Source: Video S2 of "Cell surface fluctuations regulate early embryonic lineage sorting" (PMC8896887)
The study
The authors take cells from the inner cell mass (ICM) of mouse blastocysts, where epiblast precursors (pEPI) and primitive endoderm precursors (pPrE) lie mixed together, and measure mechanical and surface properties of the two types.

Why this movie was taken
It belongs to a set of live recordings of single dissociated E3.75 ICM cells on poly-D-lysine-coated dishes, with or without added FGF2, a growth factor. The cell here is probably a pEPI cell with FGF2, but the frames carry no label of cell type or treatment. Genotype: mTmG+/- Pdgfra-H2B-GFP/+. Left panel: bright field. Right panel: fluorescence, with the membrane label (membrane tdTomato from mTmG) apparently shown in white and Pdgfra-H2B-GFP, a nuclear reporter of the primitive endoderm lineage, in green. One confocal plane through the middle of the cell, every 10 s for 5 min; clock in min:s. Scale bar 5 µm.

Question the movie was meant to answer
How does the outline of a single isolated ICM cell behave over five minutes?

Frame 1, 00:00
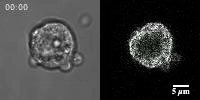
A single ICM cell, about 13 µm across and cut off from its neighbours, is holding itself nearly round under the tension of its actomyosin cortex, the contractile actin and myosin II layer beneath the plasma membrane. In other cells, a bleb forms where membrane detaches from the cortex or the cortex ruptures: cytoplasmic pressure inflates the patch for about 10-30 s, then a new cortex forms under it and pulls it back over 1-2 min (PMC4632591). Membrane-to-cortex linkers such as ERM proteins, together with cortical tension, set how often this happens. Filming every 10 s should therefore show whether this cell's surface is quiet or active, a property that could differ between pEPI and pPrE and influence how they sort.

At the start most of the outline is smooth, but rounded protrusions about 3 µm wide cluster along one side, with another farther round. They look like blebs, and their faint membrane signal suggests thin membrane partly outside the focal plane; attached fragments from dissociation remain possible until they change. The membrane label, probably tdTomato although the study also used a CellMask dye on such cells, fills a broad peripheral zone, probably endomembranes, around a large dark nucleus. Pdgfra-H2B-GFP is barely detectable there, which fits a pEPI cell but does not prove it.

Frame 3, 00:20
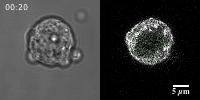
The cell's surface is active: within 20 s it pushes out a broad, low bulge about 1 µm high on the flank opposite its most prominent protrusion. The bulge shows as a shoulder in bright field and as membrane tdTomato displaced outward, with labelled material still lying inside it, and the rest of the outline becomes more angular. Cytoplasmic pressure has probably inflated a patch where the cortex weakened or membrane attachment loosened. The bulge appears mainly in the last 10 s, which suits bleb expansion, but the whole cell also shifts by over 1 µm, so rolling or a change of focal plane could contribute.

The older protrusions behave differently. The most prominent one barely changes, and its neighbour sits closer to the body, perhaps starting to retract. Their tdTomato signal fades while they remain visible in bright field, so they have probably left the confocal plane. Twenty seconds is too short to rule out attached fragments. Pdgfra-H2B-GFP stays barely detectable.

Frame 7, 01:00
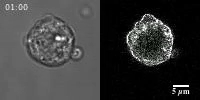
The cell blebs in earnest: within a single 10 s interval, by 00:30, it inflates two neighbouring blebs on the side away from its older protrusions, the larger about 4 µm wide and 2-3 µm high. Each is a thin membrane tdTomato rim around a nearly unlabelled interior, as expected if pressure drives cytosol into a detached patch while endomembranes stay behind.

Slower settling follows. The smaller bleb is already flattening by 00:40, and by 01:00 the larger one is lower, more pointed and broad-based. Actin and myosin have probably reassembled beneath the membrane and begun pulling it in, though neither is labelled. The flank bulge persists, still filled with endomembrane.

Two older protrusions merge into the outline in bright field, mostly between 00:30 and 00:50, which supports retracting blebs, although refocusing may contribute. The most prominent one hardly changes for a full minute, so an attached fragment or stalled bleb now seems likelier there.

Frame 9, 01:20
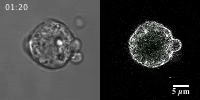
The cell nearly completes one bleb cycle and starts another elsewhere. The large bleb that inflated by 00:30 sinks by about 1 µm in 10 s, to a low swell by 01:10, about 40 s after it appeared, and that swell is flat by 01:20. Bright field also shows the outline smoothing there, so this is not just a change of focal plane. Endomembrane tdTomato now reaches the edge at that site, and the edge itself is diffuse, perhaps because surplus membrane is wrinkled over a contracting cortex.

By 01:20 a new, nearly spherical bleb about 3 µm wide has inflated beside the persistent protrusion, where the membrane was smooth 10 s before. Its thin tdTomato rim, almost empty interior and narrowed neck suggest that cytosol has entered a small, sharply bounded detached patch. Pressure raised by the first retraction may have helped trigger it, as modelling of blebs proposes (PMC4632591), but local weakness alone could suffice.

The earlier endomembrane-filled shoulder flattens, while bright field shows a low cap growing on that flank, with little matching tdTomato, so probably another bleb mostly outside the confocal plane. The persistent protrusion still does not retract.

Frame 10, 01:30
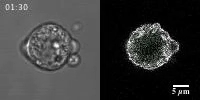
The cell already begins to reshape its newest bleb while its surface stays active elsewhere. In 10 s the nearly spherical bleb loses its narrow neck and becomes a broad-based cone, although its tip stays almost as far out. Its tdTomato rim still surrounds a mostly unlabelled interior, so endomembranes have not yet moved in. The earlier large bleb passed through a similar pointed shape before retracting, so cortex is probably reassembling here too; membrane peeling farther from the cortex at the neck could also widen the base.

A small bump about 2 µm wide and 1 µm high appears on the adjacent flank, with tdTomato inside. That suggests it carries endomembrane or folded membrane rather than clear cytosol, and bright field shows no obvious match, so calling it a bleb is tentative. The opposite cap grows more prominent in bright field, still without a tdTomato rim, which supports an out-of-plane bleb. The persistent protrusion remains rounded and unretracted.

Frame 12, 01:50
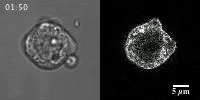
The cell turns the tentative bump into a clear bleb while it begins to draw in the older one. Within 10 s, by 01:40, the bump swells to about 4 µm across its base and nearly 3 µm high, with a membrane tdTomato rim around a mostly dark interior. So the bump was probably an early bleb, and the tdTomato inside it did not argue against one. By 01:50 its tip stands almost as far out, but tdTomato has moved into its base and the dark part of the interior is shorter, as expected if endomembranes begin refilling it before contraction brings the tip in.

The neighbouring bleb loses its separate outline and becomes a broad shoulder, while some tdTomato spreads into it. Its tip holds until 01:40, then moves in by about 0.6 µm by 01:50. It had already broadened at 01:30, so widening came before retraction, perhaps while cortex was reassembling beneath the membrane.

On the opposite flank, the cap flattens into the outline in bright field, supporting a retracting out-of-plane bleb. The persistent protrusion keeps its round shape and narrow neck and moves with the cell, which favours an attached fragment or stalled bleb.

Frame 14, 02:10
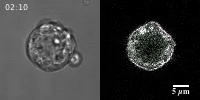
The cell takes in both visible blebs and returns toward a rounder shape, with no new bleb inflating in the confocal plane over these 20 s. By 02:00 the older shoulder has shrunk to a small nub and endomembrane tdTomato fills its formerly dark interior. The newer bleb grows blunter, and by 02:10 it is only a low, wide corner. Their tips move inward by about 1 µm or less, while the notch between them fills out and the flank below becomes convex. The blebs are therefore absorbed partly by broadening into the body. This fits cytosol flowing back as reassembled cortex contracts, though slight rolling or refocusing, suggested by changed bright-field texture, could add to the rounding.

The shoulder bleb has taken about 50 s from inflation to near disappearance, close to the first large bleb's 40 s. A faint cap beyond the tdTomato outline remains in bright field, so out-of-plane activity may continue. The persistent protrusion still does not retract.

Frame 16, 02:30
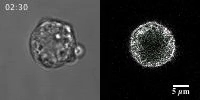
The cell finishes absorbing its two blebs and, in the confocal plane, becomes almost circular again. The older nub is gone by 02:20 and the newer bleb's low corner flattens by 02:30, about 50 s after it inflated, in line with the two earlier cycles. The similar lifetimes would fit a pace set by cortex reassembly and contraction. No new bleb has inflated in this plane since 01:40. The slightly ragged tdTomato edge could again be surplus membrane folding, but noise limits that reading.

The rest of the surface is probably not quiet. In bright field the body becomes more angular, with a low shoulder beside the persistent protrusion and the faint cap still present, neither with a clear matching tdTomato bulge, so blebs may lie outside the plane. The cell also turns: between 02:20 and 02:30 the whole outline shifts by about 1 µm, and the persistent protrusion moves a further 2 µm round the body, with an inner granule swinging the same way by less. This is mostly turning within the plane, which would not hide blebs by itself, but changes among the granules allow some tilt too, so the round outline remains weak evidence of a pause. The protrusion stays attached and unretracted.

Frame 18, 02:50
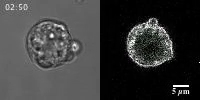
The cell's surface is still active: by 02:50 a small, nearly spherical bleb about 3 µm wide stands out from an edge that was smooth in the confocal plane 10 s earlier. Its thin membrane tdTomato rim, dim interior and constricted base resemble the bleb of 01:20, so cytosol has probably filled another small patch of detached membrane. It may not be new, though. Its tip reaches about as far as the faint bright-field cap already present on that side. Granules and the persistent protrusion also shift by nearly 2 µm over these 20 s; about half of that is movement of the whole cell, but the rest leaves room for turning that brought an existing bleb into the section. Either way, the circular outline at 02:30 did not mean a quiet surface.

Near the persistent protrusion, the flank begins to bulge by 02:40 and forms a pointed tdTomato corner by 02:50. This now matches the bright-field shoulder there, supporting a real deformation, which grows in the section over these 20 s. The protrusion itself remains attached and unretracted.

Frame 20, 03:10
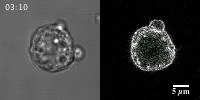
The cell keeps inflating the small bleb it showed at 02:50. By 03:00 the bleb has widened from about 3 to 4.5 µm while its base broadens, and at 03:10 it keeps that width and its rounded shape, although its tip already stands about 0.4 µm lower. Cytosol has probably kept flowing in as membrane peeled from the cortex around the neck, and growth has now stopped. A membrane tdTomato band lies across the base at 03:00 and is brighter at 03:10, with a mostly dark interior beyond. Endomembranes are probably being held back there, perhaps by cortex left behind, and the lack of a pointed shape suggests strong contraction has not begun. The matching bright-field bulge becomes obvious only at 03:10, as granules and the persistent protrusion move by about 2 µm. More than half of that is a shift of the whole cell, so turning could account for only part of the apparent growth.

Near the persistent protrusion, the pointed corner blunts by 03:00 and is a smooth curve by 03:10. The bright-field shoulder shrinks too, so this deformation was probably retracting. The protrusion itself remains rounded and attached.

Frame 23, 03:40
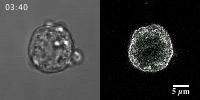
The cell now retracts the bleb that was still rounded at 03:10, taking most of it in over about 30 s. At 03:20 the bleb has settled slightly but keeps its rounded shape. Its tip then moves in by about 0.6 µm in each of the next two 10 s steps: by 03:30 it is a blunt cone, and by 03:40 only a broad swell remains. Membrane tdTomato rises in the shrinking interior as the band at its base weakens from its peak, so endomembrane is probably returning as reassembled cortex contracts and cytosol flows back. The bright-field cap flattens too, and the granule beneath it stays nearly in place, which favours retraction over rolling. From first clear view at 02:50 to near absorption took about 50 s, matching earlier cycles and making it likelier that this bleb was newly formed then.

By 03:40 a small bump, about 2 µm wide, appears beside the fading bleb in bright field only: perhaps an out-of-plane bleb, or a drifting particle. The persistent protrusion remains attached and unretracted.

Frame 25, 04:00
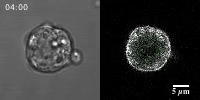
The cell finishes absorbing its last large bleb and rounds up again in the confocal plane. The broad swell left at 03:40 has flattened by 03:50, about 60 s after the bleb came clearly into view and slightly longer than earlier cycles. Endomembrane tdTomato fills the former bleb site, and by 04:00 a more continuous rim borders much of the cell, as expected if cytosol has returned and reassembled cortex again supports the membrane.

The small bright-field bump stays attached at 03:50, then sinks by 04:00 into a low, pointed cap continuous with the outline, beside at most a tiny tdTomato peak. This makes a retracting, mostly out-of-plane bleb likelier than a drifting particle. A faint low shoulder also appears on the flank away from the persistent protrusion by 03:50, without a tdTomato bulge. It may be another out-of-plane bleb, but granules brighten and fade nearby, so rolling or refocusing could also reveal it. The persistent protrusion remains attached and unretracted.

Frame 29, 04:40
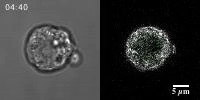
The cell is active again beside its persistent protrusion, where it forms a small bump. Only faint membrane tdTomato marks this flank at 04:10; by 04:20, within 10 s, a protrusion about 2.5 µm wide and 2 µm high stands there. It holds through 04:30, then broadens at its base by 04:40, with a thin outer arc separated from the endomembrane-rich body. Bright field shows matching material in the angle above the persistent protrusion, so this is probably a separate small bleb, and its quick rise fits one. Its dim tdTomato without a sharp rim is less typical, however, and the section through the body narrows by about 0.7 µm between 04:00 and 04:40, so the focal plane has probably moved off the cell's widest level and may have cut into membrane that was already there. The wider base without clear inward movement of the tip resembles earlier blebs shortly before retraction.

Elsewhere the pointed cap flattens by 04:20 and the faint opposite shoulder is gone by 04:40, which fits retraction out of plane, although the same change of focus could help to hide them. The persistent protrusion remains attached and unretracted.

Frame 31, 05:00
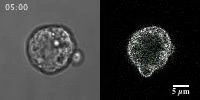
The cell inflates another bleb, on the flank opposite its bright-field granules, while taking in the small one beside the persistent protrusion. Within 10 s, by 04:50, a smooth stretch of edge becomes a round bleb about 4 µm wide and nearly 3 µm high, its membrane tdTomato rim closed off by a labelled band at a narrowed neck. By 05:00 it is a broad-based cone, the band is breaking up and the tip has not moved in, as in earlier blebs just before retraction. Bright field changes little there, but granules shift by only about 0.5 µm, so inflation is likelier than rolling.

The small bump shrinks to a faint remnant as bright-field material above the persistent protrusion clears, which supports a separate bleb lasting about 50 s.

Over five minutes, this cell blebs repeatedly at changing sites, each cycle lasting about 40-60 s. Its persistent protrusion never retracts, so it is probably an attached fragment or stalled bleb. The movie alone cannot tie this activity to pEPI identity or FGF2.

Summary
The cell's outline reflects a balance between cytoplasmic pressure and the actomyosin cortex that holds the membrane. Where that hold fails locally, cytosol probably inflates a bleb. Reassembled cortex then probably pulls it in, though neither actin nor myosin is labelled here.

The cell starts nearly round at 00:00, with protrusions along one side. By 00:30 it inflates a large and a small bleb within 10 s; the small one flattens almost at once and the large one is down to a low swell by 01:10. A nearly spherical bleb by 01:20 and a neighbour by 01:40 are absorbed by 02:20 and 02:30, when the confocal outline is almost circular. Another bleb, clear at 02:50, enlarges by 03:00 and is absorbed by 03:50. A small bump beside the persistent protrusion rises by 04:20 and fades by 05:00, while a last bleb inflates by 04:50 and is still out when the movie ends.

The membrane label, probably tdTomato, first outlines bleb interiors about as dim as the nucleus, then reaches into them as they shrink. This suggests that endomembranes enter later than cytosol, although cytosol is not labelled.

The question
The movie answers it for this one cell. Its outline is unstable: a rounded body repeatedly bears blebs that stand about 2 µm beyond the rest of the outline, at changing sites, and the main ones last 40-60 s. In other cells blebs expand for 10-30 s and retract over 1-2 min (PMC4632591), so this cell's cycles are rather short. The clearest frames are 00:30, 01:20, 01:40, 03:00-03:10 and 04:50-05:00, with near-circular intervals around 02:30 and 04:00.

Other single-cell movies from the same study give a rough comparison. Pdgfra-H2B-GFP here is as faint as in another GFP-dim cell and far weaker than in two GFP-bright cells, which supports pEPI identity. The other GFP-dim cell stays almost circular (outline deviation about 0.2 µm, against 0.45 µm here). One GFP-bright cell blebs far more (about 1.2 µm) and the other has many small blebs (about 0.36 µm). A GFP-dim cell can thus bleb clearly, but these are single cells of unlabelled treatment, and attached fragments add to the figures, so they cannot separate the effects of lineage and FGF2.

Bleb number and exact lifetimes are uncertain because one plane misses blebs above and below it, the cell shifts and turns, focus changes, and 10 s sampling blurs expansion.

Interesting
1. The main in-plane blebs all peak near 2 µm and those followed to the end last 40-60 s, whereas a companion less than half as high flattened in 10-20 s. Cortex reassembly may set a common pace for blebs of one size, with small ones closing sooner. Confidence is low to moderate, from one cell and one small bleb. Fast volumetric imaging with F-actin and myosin reporters, with and without mild myosin inhibition, would test it.

2. Some blebs, such as those of 01:20 and 04:50, become broad-based cones before their tips move in. At 03:00-03:10 a bright membrane band crosses a bleb's base and later weakens, and a fainter line at 04:50 is lost by 05:00. Old cortex may hold back endomembranes until it is dismantled. I am fairly confident of the shapes, but not of the cause; folded membrane at the neck, or simply the edge of the endomembrane zone, could also make the band. Imaging F-actin with an ER marker would help.

3. One rounded protrusion stays attached throughout while blebs come and go beside it. It could be a stalled bleb lacking contractile cortex, or a fragment from dissociation; I cannot choose. Photobleaching a cytosolic marker would show whether it shares cytoplasm with the cell, and an actin label whether it has a cortex.

